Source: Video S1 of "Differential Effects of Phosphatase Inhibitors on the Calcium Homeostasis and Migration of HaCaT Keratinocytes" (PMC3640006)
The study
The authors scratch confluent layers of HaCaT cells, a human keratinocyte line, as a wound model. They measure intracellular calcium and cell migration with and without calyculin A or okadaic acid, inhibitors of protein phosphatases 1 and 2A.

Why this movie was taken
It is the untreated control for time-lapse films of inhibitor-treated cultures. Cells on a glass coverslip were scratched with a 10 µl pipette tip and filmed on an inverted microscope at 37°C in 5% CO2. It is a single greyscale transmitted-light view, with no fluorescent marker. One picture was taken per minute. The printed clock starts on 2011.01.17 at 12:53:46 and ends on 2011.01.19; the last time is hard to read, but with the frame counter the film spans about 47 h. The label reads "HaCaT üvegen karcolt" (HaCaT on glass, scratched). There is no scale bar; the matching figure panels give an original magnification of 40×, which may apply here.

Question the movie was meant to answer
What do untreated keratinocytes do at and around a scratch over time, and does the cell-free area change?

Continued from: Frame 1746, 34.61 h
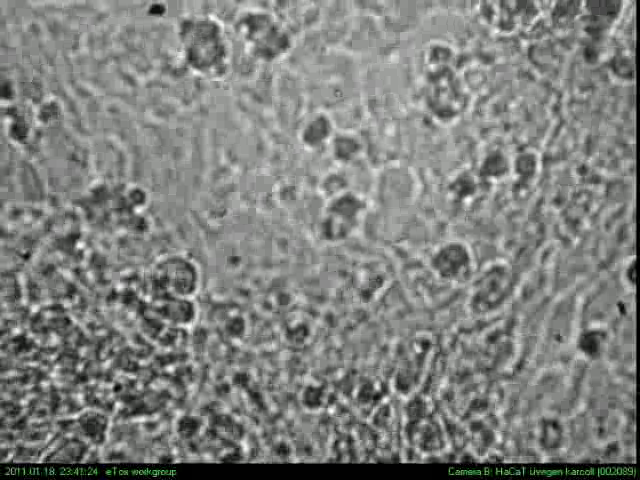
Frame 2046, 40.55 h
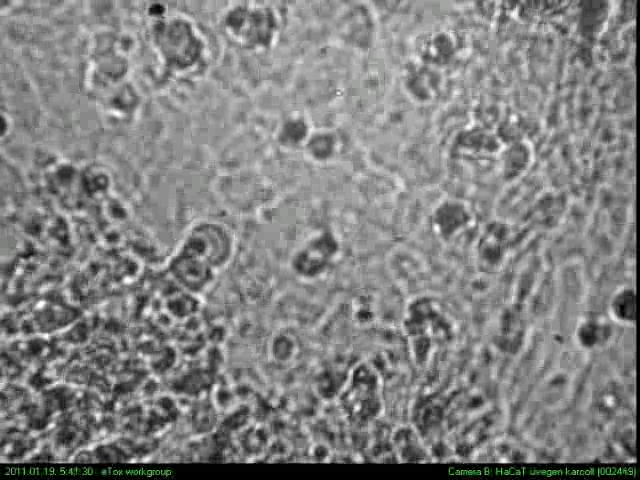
The joined keratinocyte sheet stays closed, while its granular left-flank zone pushes farther over or among the broad central cells. At the leading corner, the stack gains a swollen, clear cap by 34.9 h, then from about 37.6 h becomes a smooth-edged finger that lengthens toward the seam and persists. Pressure from crowding behind could squeeze weakly attached cells outward; the cap may be a large bleb or a fluid-swollen cell. Behind it, the zone increasingly resolves into separate, bright-bordered profiles. This favours packed or multilayered cells over debris alone, though focus may contribute and many could be dying.

Opposed flows continue past fixed specks: dark bodies above the finger back away as it advances, and the central pair drifts the same way, while the oval cell right of centre and its neighbour move upward together. The lobed central body stays compact and unspread, further supporting apoptosis. Irregular clumps emerge below the central zone by 36.3 h and near the upper left by 38.6 h, perhaps more rounded or dying cells. No completed division can be followed.

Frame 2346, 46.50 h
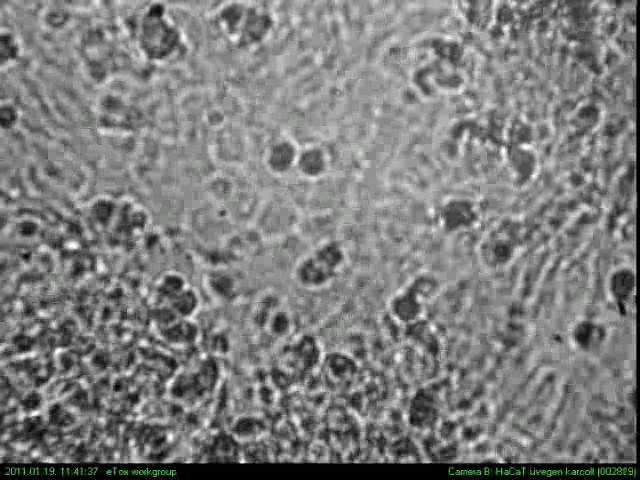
The joined keratinocyte sheet stays closed, but its most prominent outgrowth collapses. The left-flank finger keeps its domed clear cap until about 43.5 h; within the next hour the cap disappears and the finger draws back into a compact stack of round profiles, where it stays. The speed suggests a large bleb or swollen cell that deflated, burst or was pulled in as support failed, though the exact step is unseen. The stack does not respread, so dying or multilayered cells remain likely.

Opposed flow persists past the fixed specks: dark bodies above the stack, which had backed away, now move toward the central zone, while the central pair drifts down mainly in the first hour and then nearly halts. The pair and the lobed body stay compact, consistent with non-dividing, possibly apoptotic cells. Along the lower side, rounded cells become more distinct and edge toward the centre, suggesting continued crowding. No completed division can be followed.

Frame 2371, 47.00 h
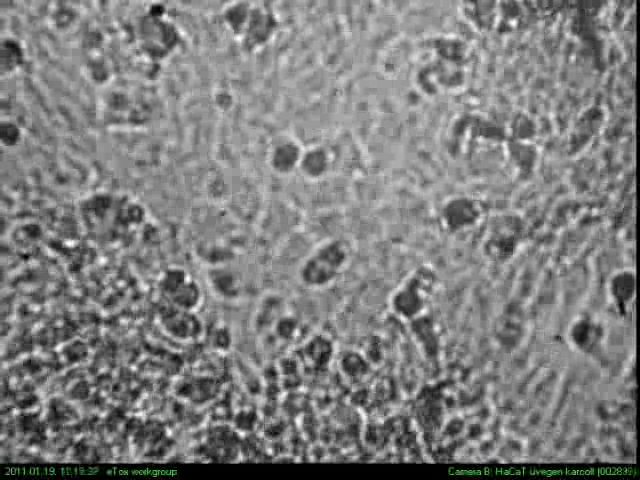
The joined keratinocyte sheet ends the film still closed, with no bare glass reopening, but its cells keep pulling and shifting locally. On the left flank the stack of round profiles holds its place and packs slightly tighter, so the finger has not regrown. Just below it, a large cell with a pointed, bright-edged tip loses that tip after about 46.65 h and becomes a lower, oval profile. It probably retracted as adhesion or neighbour support failed, though altered focus could exaggerate the loss.

Rounded cells along the lower side slide together toward the opposite flank, while dark bodies at the far left move down past fixed specks, so flow remains uneven. Right of centre, a cell below the former oval cell draws into a narrow, tapered form, perhaps under tension. The lobed central body loses its notch but neither separates nor spreads, still favouring a dying cell. No division is visible. Untreated keratinocytes therefore closed the gap in this view by about 17 h, then kept crowding for the remaining 30 h while their collective flow faded to slow, local shifts.

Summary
HaCaT keratinocytes migrate as a connected sheet. In such sheets, actin-driven lamellipodia pull on integrin adhesions, and junctions pass the load to following cells; none of these molecules was labelled here. At 0 h the wounded margin was smooth and thick. Within about half an hour it became a thin, ragged fringe, and lamellae then pushed outward. The front advanced unevenly, nearly pausing around 6.2 h, while interior cells kept moving. Two cells behind the front divided at about 6.4–6.6 h, a third probably did, and two more followed at 7.8 and 8.8 h.

Advance roughly doubled in pace after about 9.6 h. An opposing sheet entered at about 12.7 h, contact began by 14.6 h, and the gap was essentially closed by about 17 h. At least five more cells divided between 13 and 17 h, and one at 22.7 h. The joined sheet never visibly reopened. Its collective flow continued past contact, then faded over the next hours to slow, often opposed local shifts that lasted to 47 h. Granular, rounded cells accumulated, mainly on the lower left flank, and some bodies shrank or stayed compact as dying cells do. A finger-like outgrowth lengthened there from about 37.6 h and collapsed by 44.5 h.

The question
The movie answers the question clearly for this view: untreated keratinocytes crawl collectively into the scratch and eliminate the cell-free area. Most of the view is bare at 0 h, the front has advanced by 6.64 h, and the sheet is continuous at 25.19, 28.56 and 47.00 h. Closure itself falls in the earlier 12.59–18.54 h interval.

It only partly answers how they do so. Migration, spreading and division all occur during closure, but their shares were not measured. With one field, no scale bar and the opposing edge initially out of view, wound width and absolute speed cannot be given. The control alone cannot show what phosphatase inhibition or calcium changes do.

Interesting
Wound closure did not stop tissue flow at once. Cells in the central zone moved toward the seam as fast just after contact as before it, then slowed severalfold over about six hours, leaving opposed, reversing local motions. Contact may first redistribute traction, with crowding and new junctions damping it later. I am confident of the motion, given the fixed specks, but not of the cause. Velocity mapping, traction microscopy and myosin or E-cadherin inhibition would test this.

Cells divided throughout closure: at least ten divisions are clear by 23 h and three more are probable. A wound-induced rise is unproven. Counts against unscratched cultures, a cell-cycle reporter and mitotic blockade would show whether division matters for closure.

One cell rounded up by 19.6 h with a bar-like plate, stayed round and undivided for about eight hours while a neighbour divided about an hour after rounding, then darkened and lost its round shape. I am fairly sure of the failed division, less of death. Chromosome and caspase reporters would show whether such arrest feeds the compact bodies.

The crowded zone built up compact bodies and a clear-capped finger that shrank back within about an hour. This could reflect multilayering, extrusion or death, with the cap a bleb or swollen cell. I am moderately sure of crowding, less of death and least of the cap's identity. Confocal stacks with membrane, caspase-3 and membrane-permeability markers, with and without medium renewal, would separate these.

